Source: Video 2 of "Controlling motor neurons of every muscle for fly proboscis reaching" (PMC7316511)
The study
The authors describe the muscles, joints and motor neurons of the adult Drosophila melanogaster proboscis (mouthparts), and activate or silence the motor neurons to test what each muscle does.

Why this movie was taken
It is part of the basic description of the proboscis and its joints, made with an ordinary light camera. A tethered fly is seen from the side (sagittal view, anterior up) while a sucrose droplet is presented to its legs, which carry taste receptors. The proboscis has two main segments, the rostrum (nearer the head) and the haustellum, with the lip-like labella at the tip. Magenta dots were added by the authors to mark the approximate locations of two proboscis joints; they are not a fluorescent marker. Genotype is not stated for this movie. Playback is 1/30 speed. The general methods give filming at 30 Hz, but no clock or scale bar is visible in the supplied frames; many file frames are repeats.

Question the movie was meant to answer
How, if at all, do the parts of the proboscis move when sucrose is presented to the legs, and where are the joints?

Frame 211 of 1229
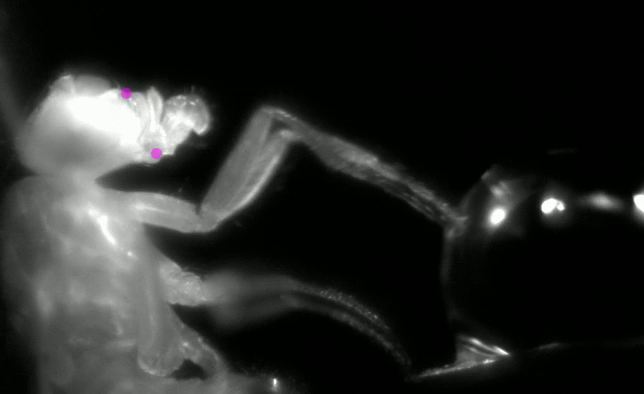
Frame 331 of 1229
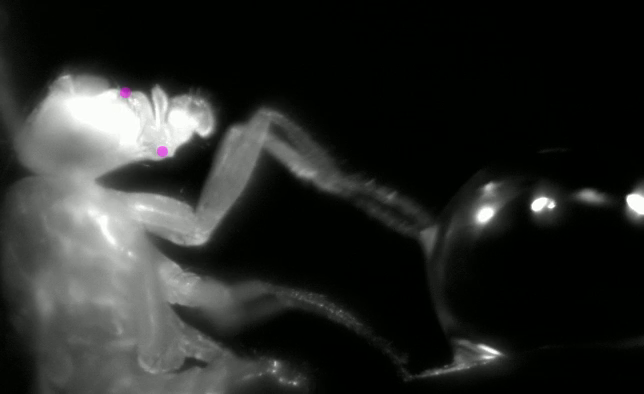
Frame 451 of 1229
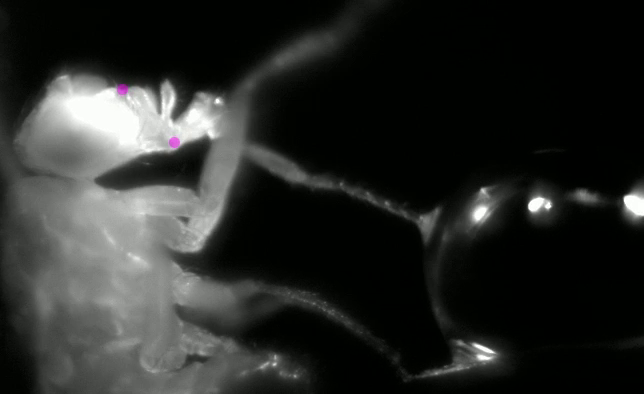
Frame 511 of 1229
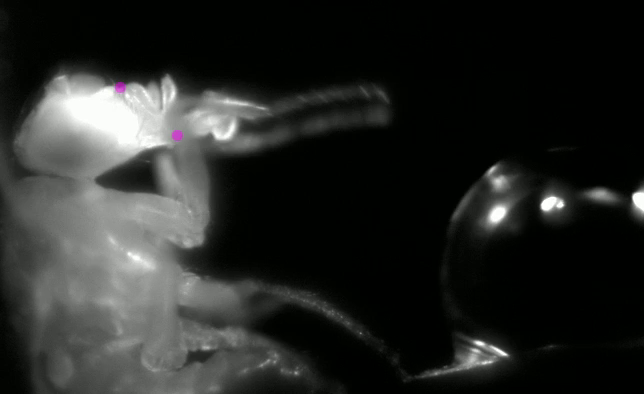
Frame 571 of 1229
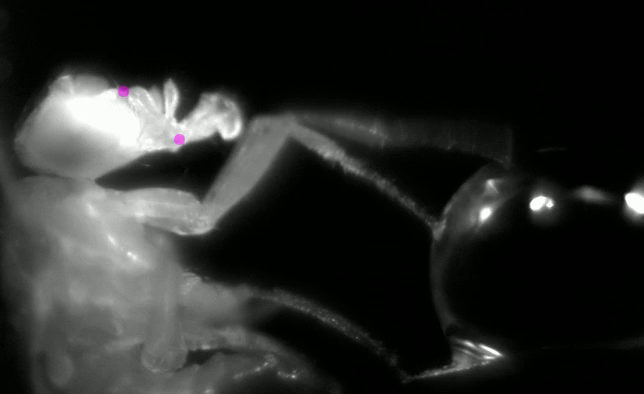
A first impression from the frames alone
The palp keeps nearly the same orientation while the rostrum beneath it rotates. Seen: between these frames the line between the joint marks turns outward by very roughly 30 degrees around a nearly still head hinge. The palp moves outward with the rostrum, but it stays close to upright in the view and may lean slightly outward late on. If it were fixed rigidly to a rostrum turning as one plate, its tip should have tipped back toward the face by a similar angle. My earlier notes said it was simply carried along, and that misses this. Inference: the palp may pivot at its base, actively or by tension in the rostrum membrane. Alternatively, the anterior wall of the rostrum may translate while the posterior side rotates, so the rostrum works more like a linkage than a single rigid lever. A steady palp bearing could keep its odour sensilla facing a fixed direction and clear of the opening haustellum. That function is a guess.

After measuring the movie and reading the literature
Fly palp turns only partly with its snout
In one filmed fruit fly the small smelling palp keeps nearly the same angle during the later part of snout extension although the snout beneath it keeps turning, but in other films from the same study the palp turns, so it is loosely attached rather than held steady.

First, what could not be shown. I cannot say what sets the palp's angle. No film moves the rostrum passively or gives a second view. My own favoured cause, pull from the unfolding haustellum, did not pass its tests: a fit from Video 2 predicts the wrong direction for Video 15, the image-to-image link late in Video 2 is weak (r = 0.42, p = 0.15), and driving the haustellum extensor mn4 shows no clear palp turn by eye.

What is seen is narrower. The maxillary palp, a smelling organ on the front of the rostrum, should tip toward the face as the rostrum swings out if both were one rigid plate. From frame 211 to 1201 of Video 2 the line between the authors' joint marks turns 28.6 degrees, while the palp, followed with a validated rotation match, turns about 8 degrees the other way. The marks are hand placed, so I also followed a patch of the rostrum's front wall. Between frames 481 and 901 it turned 16.5 degrees while the palp stayed within a few degrees and the head stayed still. In the last frames the far palp comes into view and the patch shifts with the palp, so part of the late tilt may be head roll.

The idea of a steady palp bearing fails. Just before the chosen window the palp swings with the rostrum (frames 121-301; first estimate uncertain). It is not clearly constant in any of four measurable clips from Videos 14, 15 and 17. It turned 34 degrees with the protractor neuron mn9 driven, and 17 degrees with the retractor neuron mn1 driven. In that mn1 example the authors' dots give about 30 degrees of rostrum rotation, so the palp follows by roughly half. Incomplete following is thus seen in two of two flies where palp and rostrum could both be measured. I claim it for no wider group.

The plain reading, about 70% likely, is that the palp stands on flexible wall and is carried loosely. Figures 1 and 6 show folded soft wall there, but that link is inference. Nothing points to an active palp muscle, and holding the palp steady for smelling is contradicted by the mn9 and mn1 clips.

The source paper pictures palps at different angles but does not measure or mention this in the passages read or in the figures opened: 1, 2, 6, 7, 8 and the first supplements to 7 and 8. The nearest other paper opened, PMC8580299, treats palp orientation as a fixed, inherited trait. Classic anatomy was out of reach. This is a small mechanical detail.

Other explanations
1. Out-of-plane change (head roll, palps splaying). FOR: far palp becomes separately visible late, match falls to 0.96-0.98, and the clypeus patch shifts with the palp after frame 1021. AGAINST: the mismatch already exists at frames 481-901 with steady head angle. About 20% as main cause.
2. Dot placement. FOR: lower dot slides relative to the visible hinge corner. AGAINST: dot-free patch turns at least as much (slope 1.55 against the joint line). About 5%.
3. Palp angle set by haustellum unfolding. FOR: level correlation 0.92. AGAINST: late image-to-image r 0.42, not significant; wrong prediction for Video 15; no clear palp turn with mn4 driven. About 30% (a sub-case of the main explanation).
4. Active palp muscle. No evidence for it; the paper's 16-muscle inventory names no palp mover. About 5%.
5. Bearing held constant for smelling. AGAINST: palp turns 34 degrees with mn9 and 17 with mn1. Under 5%.
6. Palp identity switch. Excluded by continuous following for frames 391-1201; less certain before.

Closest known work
PMC7316511 (source, opened): same movement; pictures palps at different angles and discusses rostrum-haustellum coupling; does not measure or mention palp rotation. PMC8580299 (opened): palp orientation perpendicular to the proboscis in D. melanogaster and parallel in D. mimica, changed by pb locus replacement; static orientation, no motion. PMC5357526, PMC2364657, PMC4927298 (abstract openings only): palp development and odour function. Five searches found no palp-angle measurement during extension. What is left as new: a measured mismatch between palp and rostrum rotation in two flies. Miller 1950 and other classic anatomy were not reachable and may already describe it.

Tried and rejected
Clypeus patch before frame 421 (r below 0.66). Frame 751 palp estimate (-21.5, r 0.87): a leg crosses the palp. Video 17 control: template angle jumps 3 to 21 as the two palps fan apart. Video 17 mn4 silencing: palp and labella overlap. Video 17 mn4 activation: palp base hidden, judged by eye only. Video 14 mn9: palp turns 34 degrees but a leg hides the haustellum hinge, so no rostrum angle. Video 14 feeding control: palp turns 12-17 degrees toward the face (frame 1300: 17 the other way, proboscis partly retracted), match 0.86-0.95 after frame 850. My first account, haustellum unfolding cancelling rostrum swing, was lowered from 65% to 30% after a check: the fitted rostrum effect at fixed haustellum joint angle is only 0.06.

